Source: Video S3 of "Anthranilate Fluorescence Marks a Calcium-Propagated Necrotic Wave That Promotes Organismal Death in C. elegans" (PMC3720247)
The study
The authors examine the natural blue fluorescence of C. elegans, which in healthy young adults is seen under ultraviolet light in granules of the intestinal cells. They ask what the fluorescent substance is, and how the signal behaves during life, ageing and death from various causes.

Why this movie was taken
It follows one young adult given a lethal heat injury, by placing a flame-heated platinum wire very briefly on the agar immediately beside it (usually near the head; the end used here is not stated). The genotype is not stated but is presumably wild type, since the companion movie shows a mutant. The worm is filmed on its agar plate. No dye or reporter is mentioned: blue is the animal's own fluorescence, seen through a DAPI filter (excitation 300–400 nm, emission 410–510 nm according to the general methods). Single panel, 284 frames, about 6 min of filming, no printed clock. Frame interval and scale are not given.

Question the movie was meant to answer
After a lethal heat injury, does the worm's blue fluorescence change in brightness or distribution, and if so where and when?

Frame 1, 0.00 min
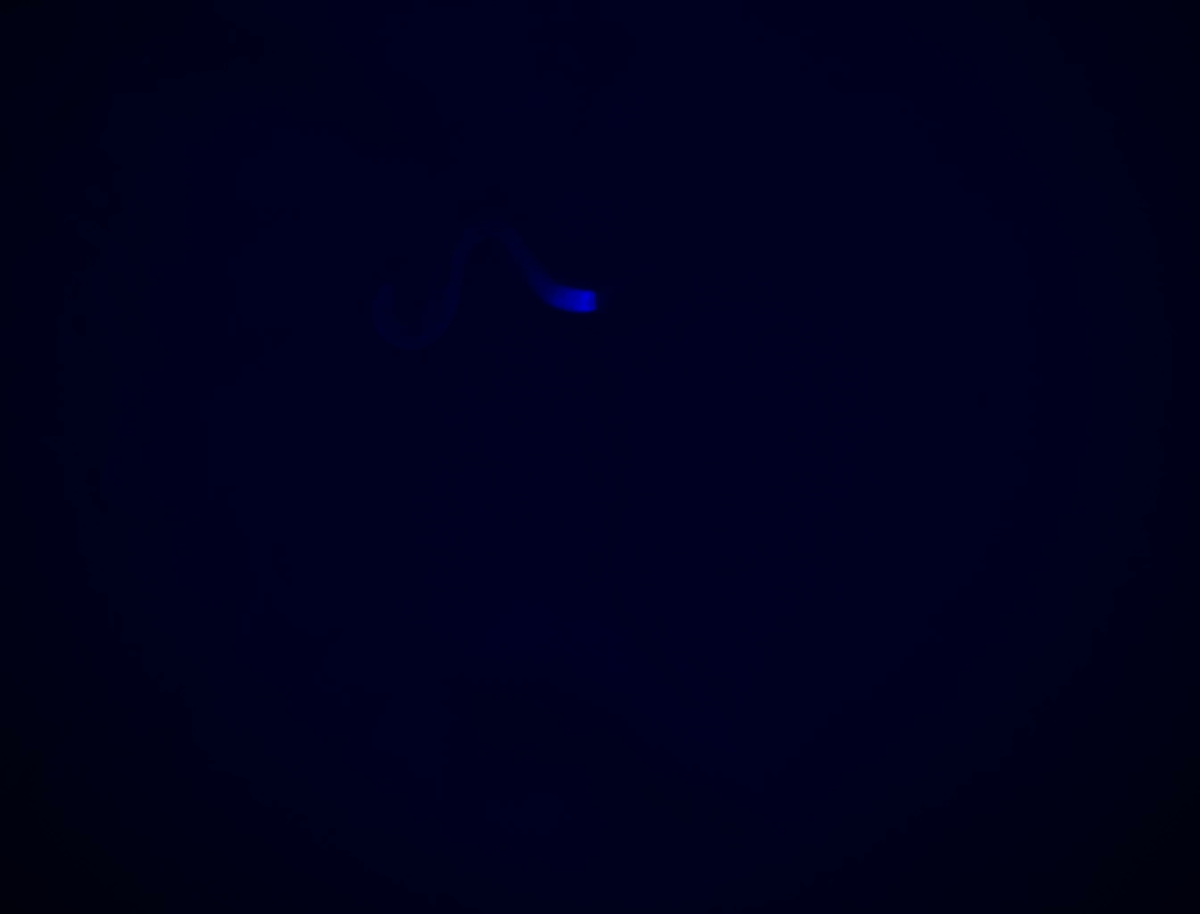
This is a single young adult hermaphrodite, presumably wild type, whose gut is a tube of 20 large epithelial cells running from pharynx to rectum. In healthy worms these cells hold their natural fluorophore in gut granules, acidic lysosome-related organelles. Other work links this fluorescence to anthranilic acid derivatives made from tryptophan by the kynurenine pathway, and proposes, without having settled it, that the dye is quenched while packed in granules and brightens when they lyse (PMC3735983). Gap junctions join neighbouring intestinal cells and normally carry the calcium waves that time defecation. The experiment asks whether a lethal burn at one end disturbs this granule store, and whether the disturbance stays local.

The injured worm has already begun to respond, or was caught just after the burn: intestine near one end glows strongly, while the rest of the S-curved body barely stands out from the agar. The glow stops abruptly toward the nearby tip, where the intestine probably ends, and fades gradually toward mid-body, so the cells closest to that end are affected most. This is probably the heated end, and the head if the usual method was followed, but the frame cannot confirm either. Granule rupture is a plausible cause; heat-driven chemistry or a pre-existing difference remains possible without an earlier frame.

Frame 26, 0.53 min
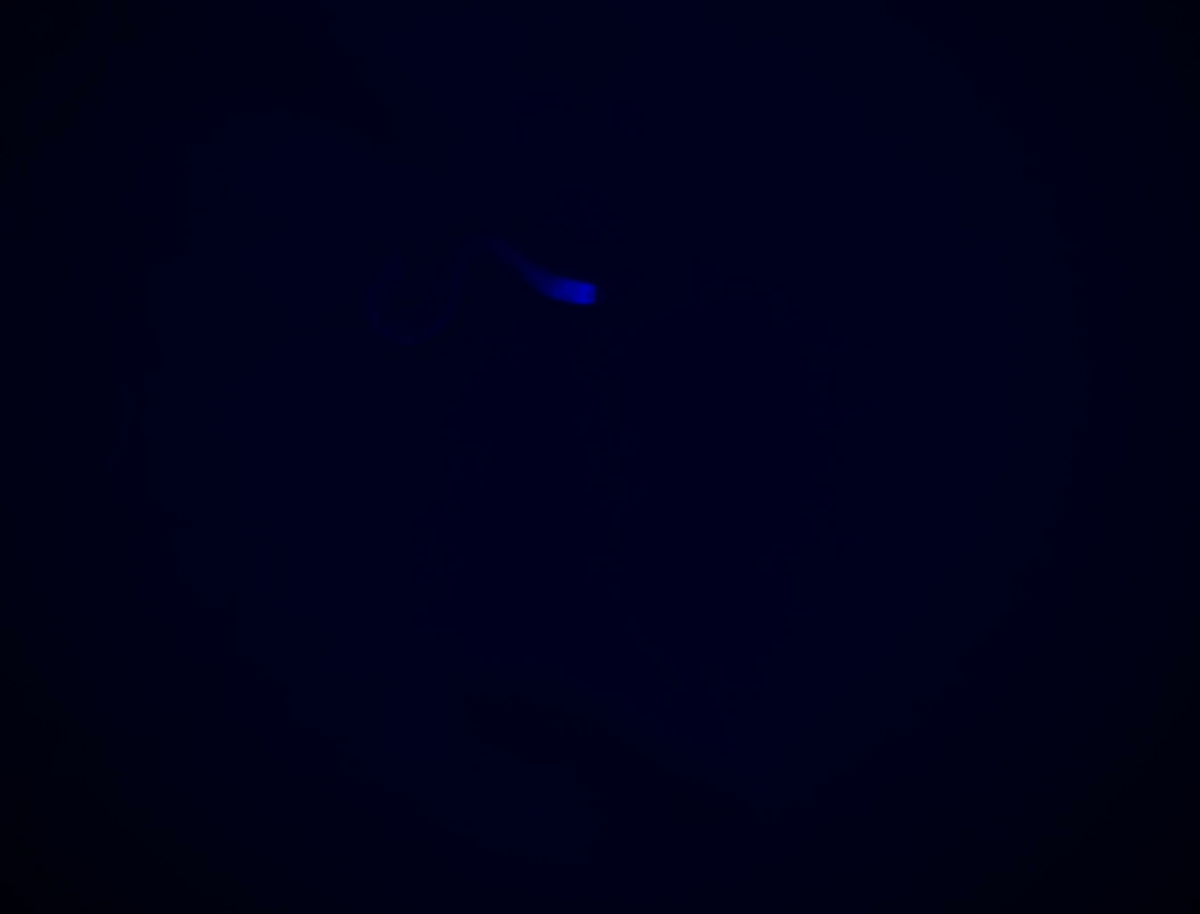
The injured worm's intestine keeps its strong fluorescence near one end, but the dim shoulder on the mid-body side is already gaining: over this half minute it brightens by roughly a quarter, with no sharp front. Either more granules are failing in cells next to the worst injury, or released dye is creeping inward; the change is small and the body is also straightening a little, so it is only a first hint. The outermost lit cells become about a tenth dimmer, and the surrounding agar dims by about the same fraction, so this is probably bleaching or falling illumination; it is not good evidence that dye is being lost.

The worm is probably still alive. Its mid-body bend flattens and the faint far half shifts its curve, while the bright end stays almost in place, tilting only slightly. That fits body-wall muscle still contracting away from a disabled, burned end, although slow passive relaxation could look similar. A lethal burn need not kill all tissues at once, so the distant intestine may still be intact, its dye packed and dim.

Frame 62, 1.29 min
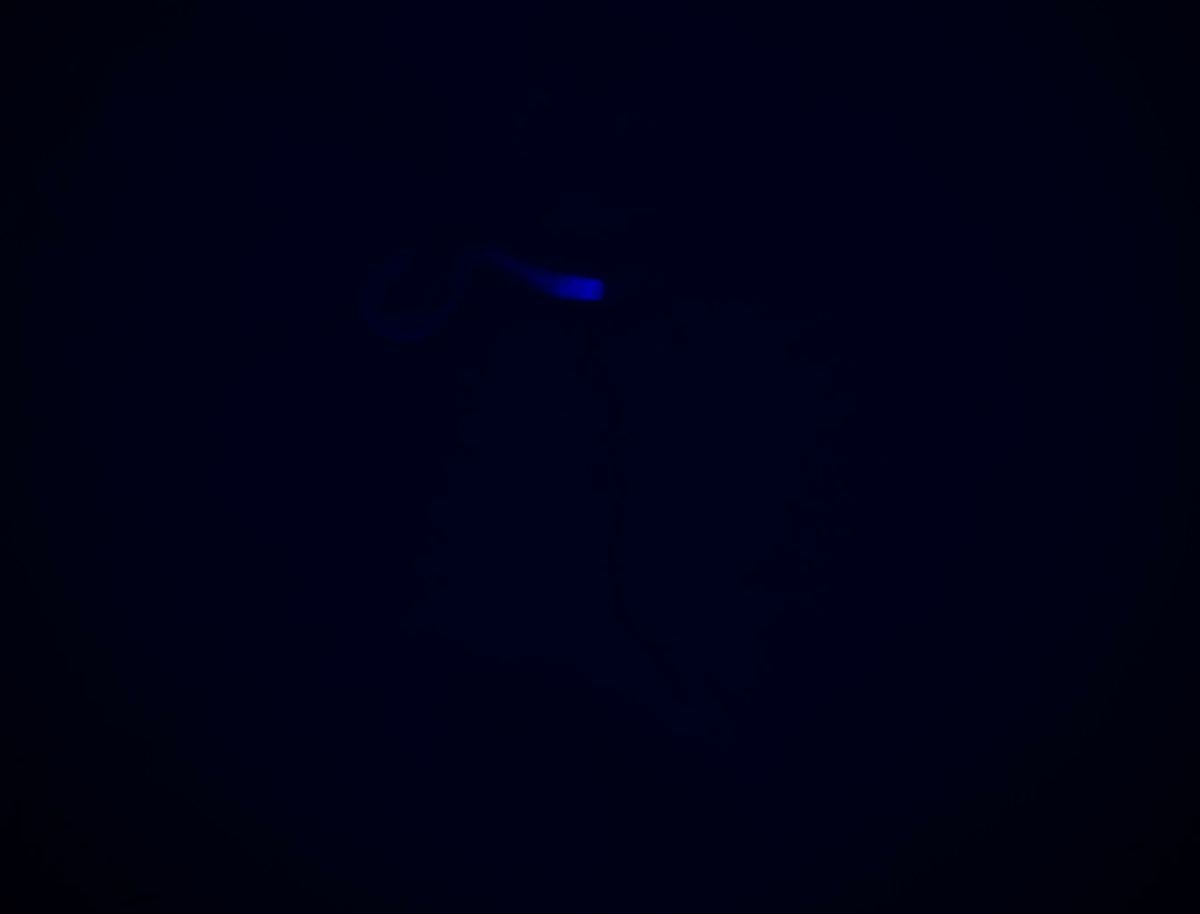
The injured worm's intestine is lighting up slowly inward from the burned end. There is still no sharp front, but the dimmer gut beside the lit segment gains by about a third over this interval while the agar darkens by about a seventh, so illumination cannot be the cause. Gradual granule failure in less injured cells would do this, as would slow movement of released dye into them. The most strongly lit cells hold nearly steady against the same loss of light, which suggests that continuing release there offsets bleaching or a weaker lamp. The rest of the body now stands out faintly as a continuous curve, but the darker agar could explain this, so it is not yet evidence of dye release in the distant gut.

The body changes posture slowly: the bright end levels and shifts slightly outward, and the far loop opens a little. No travelling bend crosses the body, so coordinated crawling has probably stopped. Weak muscle contraction or passive relaxation would fit equally well, making my earlier "probably still alive" less secure.

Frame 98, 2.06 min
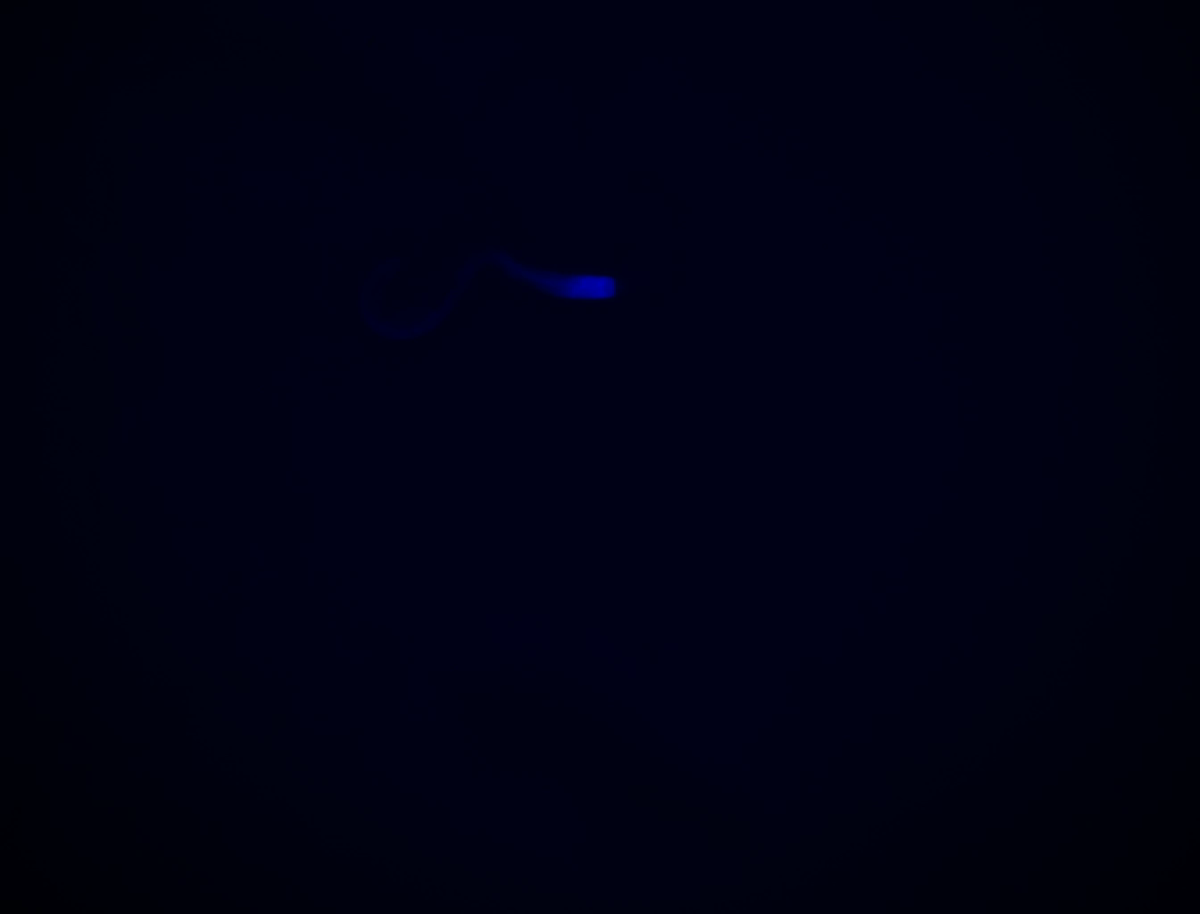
The injured worm's intestine keeps brightening without a sharp front. The dim stretch beyond the lit segment, reaching to about a third of the way along the visible gut, gains another 20 to 45% while the agar darkens further. The distant gut also rises, from very faint to about twice its half-minute level, so the response is no longer confined to one end. Granules may be starting to fail at a low rate well away from the burn; a calcium signal through gap junctions could recruit these cells, and mild heating further along the body could too. The most strongly lit cells hold steady or gain slightly, so any dye they have released is probably retained within the tissue rather than leaking out.

The body does move, mostly in the last quarter minute: the bright end slides a little outward and the mid-body bend shifts with it, while the far loop stays nearly in place. Weak muscle contraction, or relaxation that lets the bent body lengthen, could do this; with no travelling bend, it still does not establish whether the animal is alive.

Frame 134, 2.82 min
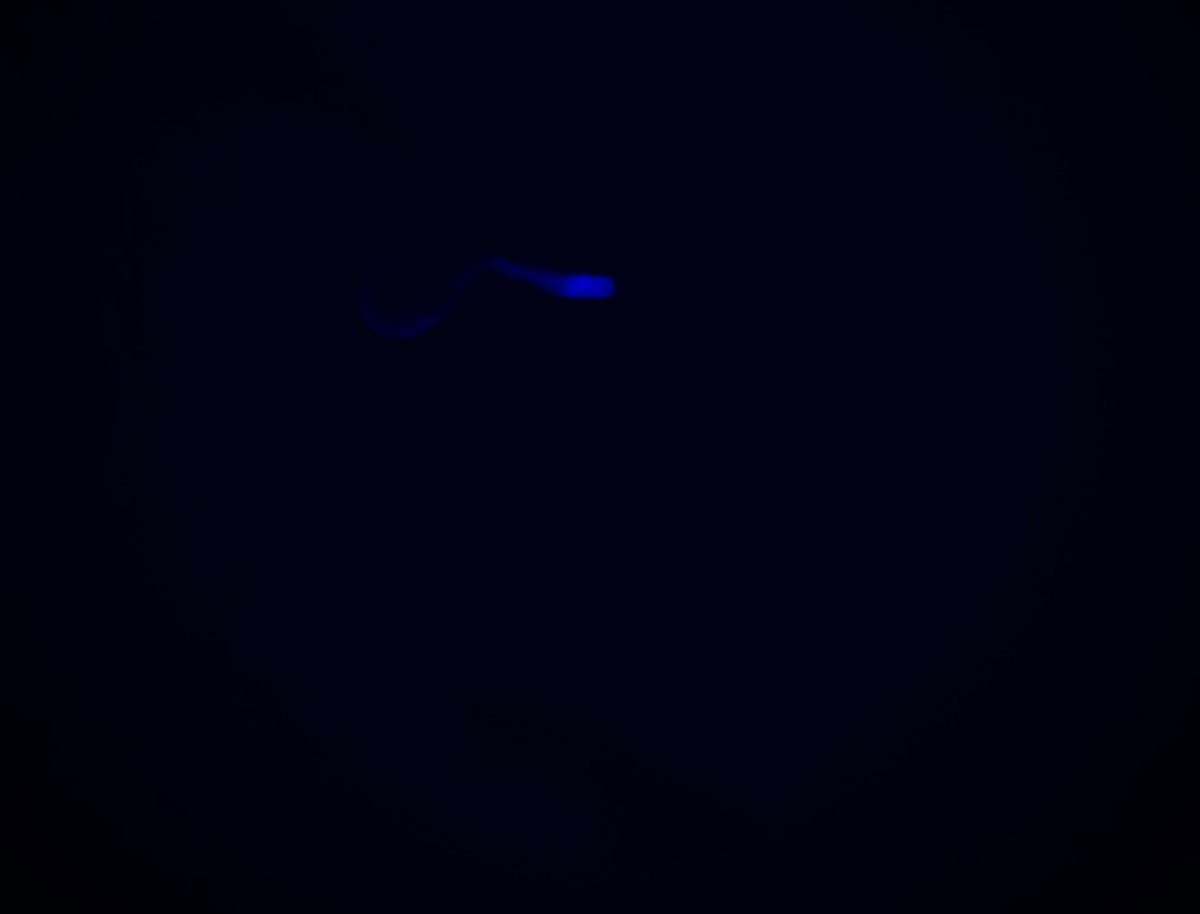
The intestine's brightening is accelerating, in the affected segment and beyond it. The lit segment now intensifies on its mid-body side, the dim stretch inward of it nearly doubles, and the far loop rises by a similar factor, so mid-body and loop emerge as a narrower, more continuous strand while the agar gets no brighter. That argues against stronger illumination and fits fluorophore becoming unquenched in more intestinal cells, probably as acidic granules fail. The peak shifts inward because the outermost cells gain nothing, which suggests spread away from the burned end, perhaps by calcium passing through gap junctions. Because the distant gut rises over the same period, without a sharp front, delayed heat damage or simultaneous granule failure remains possible.

The bright end draws in slightly until about 2.4 min, then eases back out, while the far loop barely moves. This reversal is hard to explain by steady relaxation alone, so some body-wall muscle is probably still contracting, which strengthens the case that the worm is alive.

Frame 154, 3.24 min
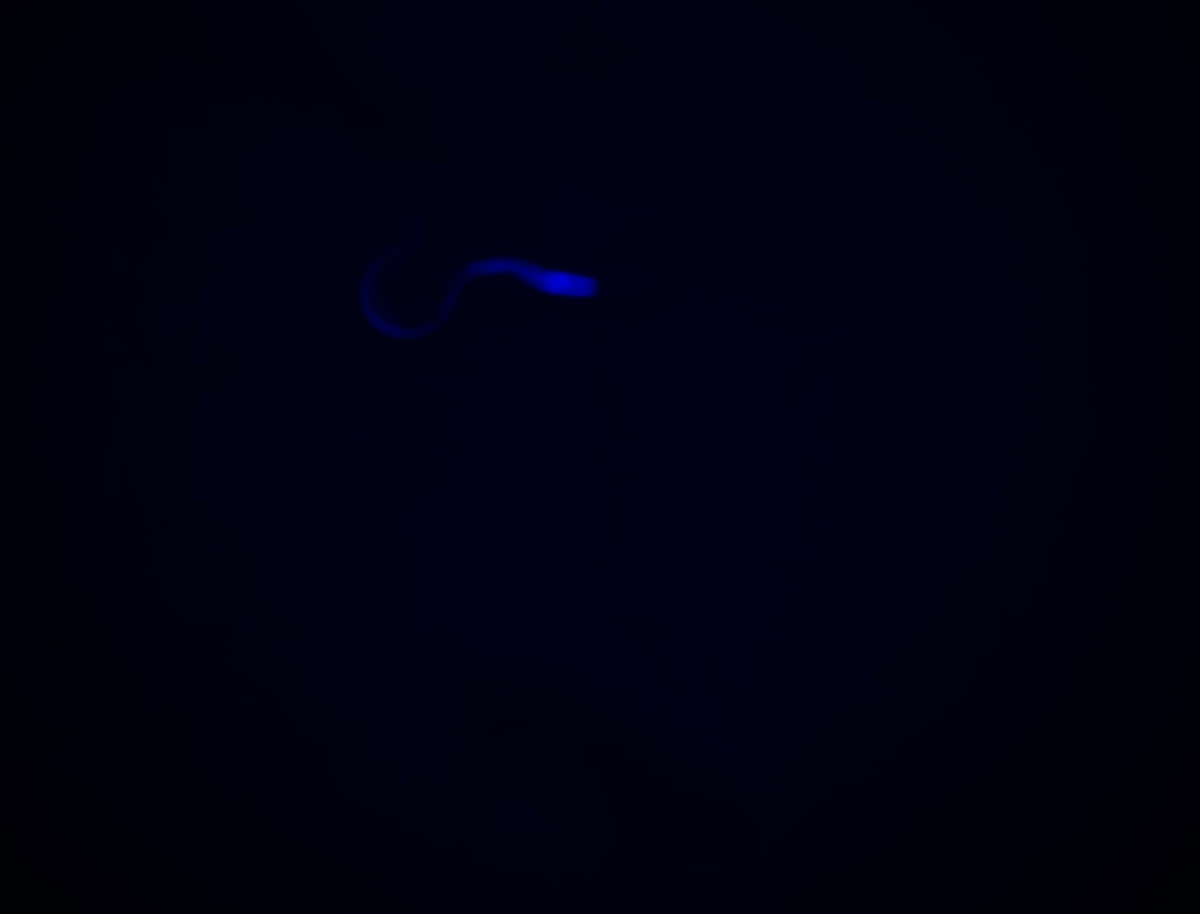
The intestine is now brightening well beyond the burned end. The gut between the lit segment and a point about a third of the way along doubles in this interval, so the mid-body bend carries a clear signal; the far loop, though much weaker, nearly doubles at the same time, while the agar stays dark. Signal is therefore always strongest toward the burn, but neighbours and distant gut rise together, with no front seen passing from one to the other. Graded, delayed heat damage explains that directly; calcium spreading quickly through gap junctions, with granules failing slowly behind it, would look the same. The outermost part of the originally lit segment does not gain, as if its granules were already spent.

The bright end draws inward as the mid-body bend rounds up, fastest after 3.18 min. The length of the body along its curve does not shorten, so body-wall muscle is probably bending or moving the worm rather than contracting it as a whole. Tissue crowding could add a little brightness near the bend, but hardly explains the gain in the nearly stationary far loop.

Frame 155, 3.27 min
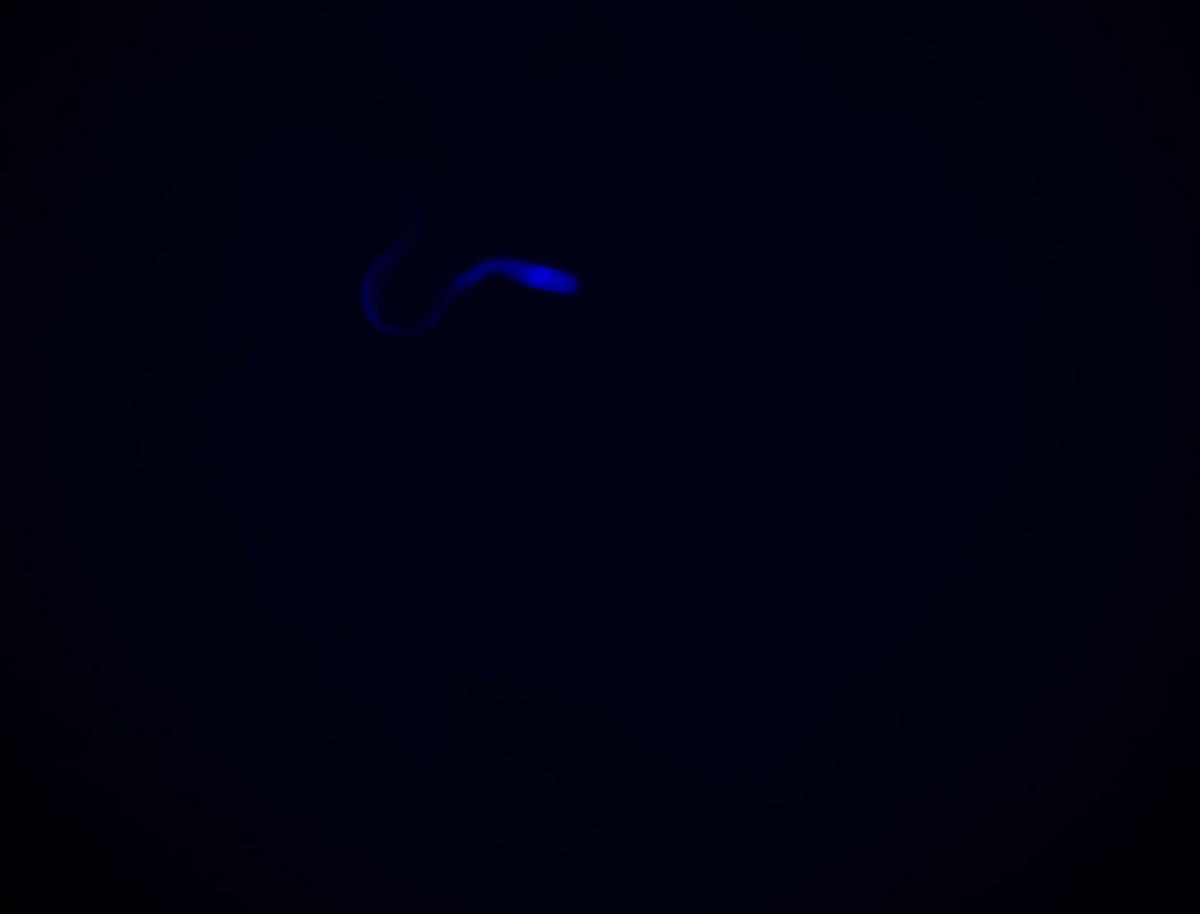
The worm is alive and its body-wall muscle is still working as a coordinated system: in little more than a second it slides along its own curved track, away from the burned end. The bright end retracts clearly while the mid-body crest stays almost in place. The step from strong to weak signal passes down beyond that crest, a slightly brighter stretch in the far loop shifts round the curve, and the far tip seems to reach further out. Tissue is therefore moving through standing bends, as in crawling, rather than the animal just bending or shortening. This weakens my earlier view that coordinated crawling had stopped. Motor neurons probably drive it, perhaps as escape from the burn: reversal if the head was heated, forward crawling if the tail was.

The intestine shows no clear new spread here, because the bright-to-dim step moves about as far as the bright end, carried with its cells. It sits about a third of the way along the visible gut, where it already was before the slide, so it probably marks a fixed border between intestinal cells that respond strongly and weakly.

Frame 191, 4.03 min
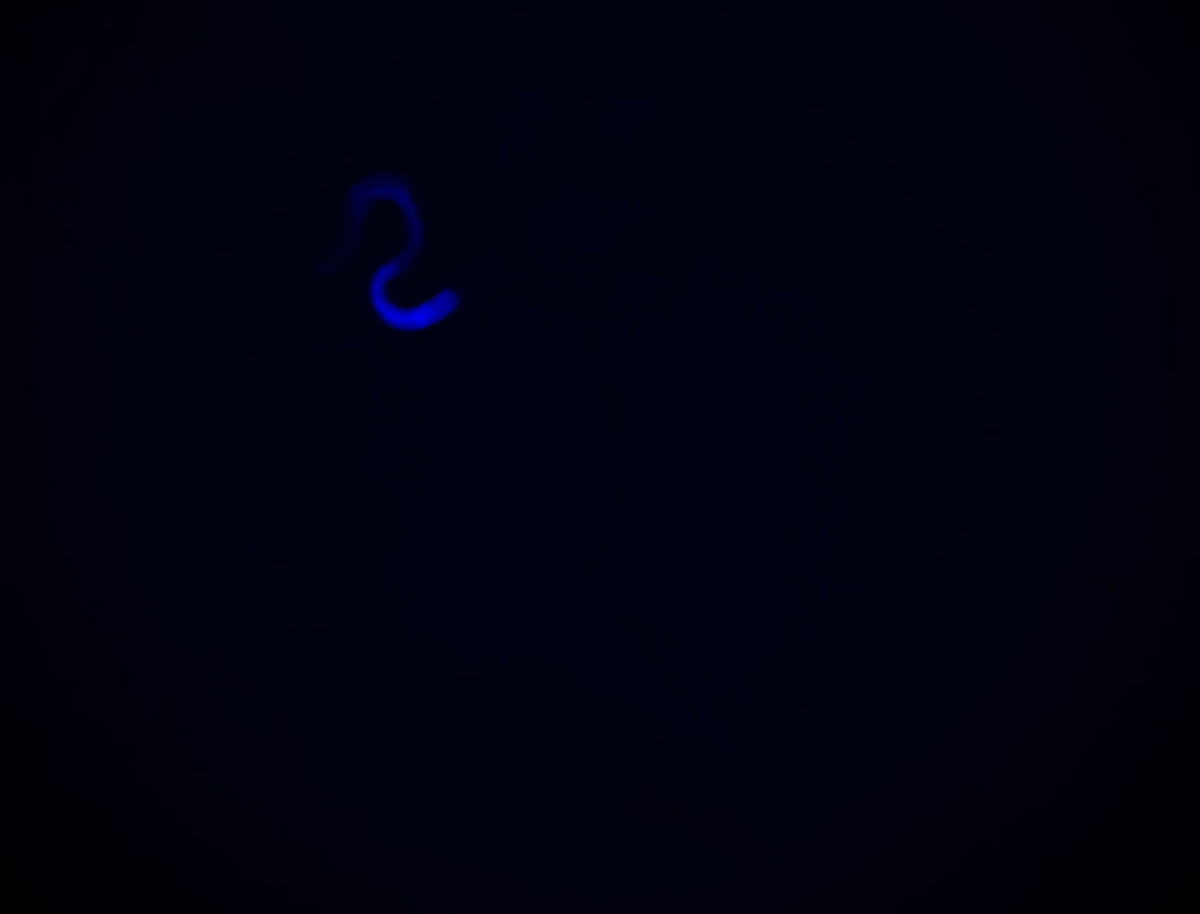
The worm crawls with its far end leading, while the intestine brightens inside the moving body. The bright end trails through the space the mid-body had occupied as the leading end forms a new bend, so motor neurons and body-wall muscle are still coordinated well beyond the burned region. The movement is fastest before 3.5 min and then slows.

Because the tissue moves, the useful measure is distance along the body. The step from strong to weak signal stays about a third of the way along the visible gut, and the intestine inside it gains by half or more, turning one peak into a long bright stretch. The gut beyond the step rises throughout the interval, more than doubling just past it and nearly doubling further out, while the agar does not brighten. The stretch just past the step remains dimmer than the gut beyond it. Tight bending could crowd some tissue, but hardly explains gains on this scale.

This fits granules releasing dye progressively in place, with cells on the two sides of a fixed border differing in dye content or in how readily they fail. It does not fit a sharp bright front running along the gut; calcium spread followed by slow release, or delayed injury, could both produce it.

